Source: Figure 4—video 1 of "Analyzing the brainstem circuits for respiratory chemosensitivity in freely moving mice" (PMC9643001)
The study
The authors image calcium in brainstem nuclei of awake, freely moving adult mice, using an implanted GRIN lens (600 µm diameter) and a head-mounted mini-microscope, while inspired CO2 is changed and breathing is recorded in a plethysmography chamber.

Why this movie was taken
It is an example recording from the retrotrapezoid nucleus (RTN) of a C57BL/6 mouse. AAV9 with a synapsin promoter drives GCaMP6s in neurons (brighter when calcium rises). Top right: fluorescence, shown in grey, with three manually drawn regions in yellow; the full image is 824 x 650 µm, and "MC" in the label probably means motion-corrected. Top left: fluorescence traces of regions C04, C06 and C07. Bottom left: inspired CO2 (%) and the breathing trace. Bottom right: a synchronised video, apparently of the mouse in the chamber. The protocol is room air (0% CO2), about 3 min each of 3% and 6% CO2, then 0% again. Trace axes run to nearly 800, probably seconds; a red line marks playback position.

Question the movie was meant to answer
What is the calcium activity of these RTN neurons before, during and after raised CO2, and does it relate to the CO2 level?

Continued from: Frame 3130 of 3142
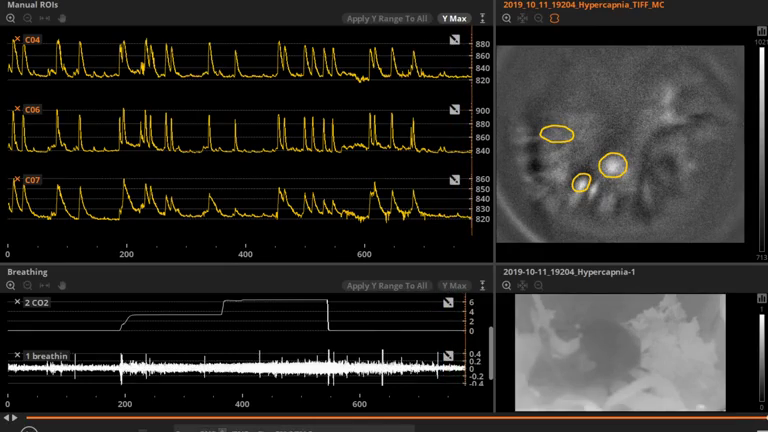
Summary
RTN neurons in the ventral medulla help convert CO2-driven acidification into stronger breathing, but synapsin-driven GCaMP6s labels neurons there generally, so these cells need not be chemosensors. The three outlined neurons (small C04, round C06, oval C07) fired brief, nearly synchronous calcium transients: four in room air (about 9, 27, 83 and 122 s), a pair straddling CO2 arrival (188 and 195 s), five more in 3% plus a partial one near 224 s, seven in 6% (about 365–547 s), and four after washout (about 608, 617, 647 and 682 s). The held closing image, also shown at the opening, is most likely one further burst at about 781 s, just beyond the plotted traces. Calcium always fell back towards baseline between clusters, even under steady CO2. In 6%, the cells fired once, near 384 s, then stayed quiet until about 456 s while breathing excursions widened. Breathing narrowed gradually after CO2 ended, whereas the bursts continued. Unoutlined neurons became active at other times, notably near 227, 286 and 580–610 s.

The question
The movie answers partly. It shows clearly that these neurons' calcium does not track CO2 level: bursts occur before, during and after raised CO2, with no sustained or graded rise, and long silences occur in 3% and 6%. Burst rate was about one per minute in room air and just over two in CO2, but the calcium signal integrated over time was no clearly higher in 6% than before CO2, and lower in the oval cell. This resembles the class the same group later calls non-coding, with sporadic activity unrelated to CO2 (PMC10773801). Gross movement was not needed, since the bursts at 9, 27, 122, 188 and 384 s came in a nearly motionless mouse, nor sufficient, since none came in the active mouse at 562–600 s. In the paper's GFP-only control movie, traces vary by only a few counts and mostly dip, whereas these rise by about 40 or more. One trial with clustered bursts cannot separate a modest rise in excitability from chance or CO2-induced arousal. Tonic firing below GCaMP6s detection and chemosensory identity remain unresolved.

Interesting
1. The bursts reach beyond the outlined cells. An unoutlined neuron about 250 µm from the round cell flared with nearly every full burst, and spots along the lens edge joined in, even in a still mouse. A common input to many scattered neurons is the likeliest cause; I am fairly sure of the synchrony and unsure of the source. Recording arousal (EEG/EMG) alongside would test it.

2. The oval cell has its own time course. It rises less than the round and small cells, decays more slowly, barely joined the 188 and 384 s bursts yet responded strongly at 195 s, and shrank through late 6%. It could be a separate neuron with slower calcium, or out-of-focus neuropil. Neuropil subtraction or two-photon imaging would help.

3. Other neurons keep different schedules. Two near the lens edge flared near 227 s and fired strongly at 580–610 s, but were still bright when the outlined cells fired at 608 s, so I see no evidence that the groups inhibit each other. Apparent dimming beside a flaring cell is probably image background subtraction. One neighbour of the small cell stayed bright at every CO2 level; it could fire tonically, or be overexpressing or unhealthy. Electrophysiology, then histology for Phox2b and nuclear GCaMP, could distinguish these.

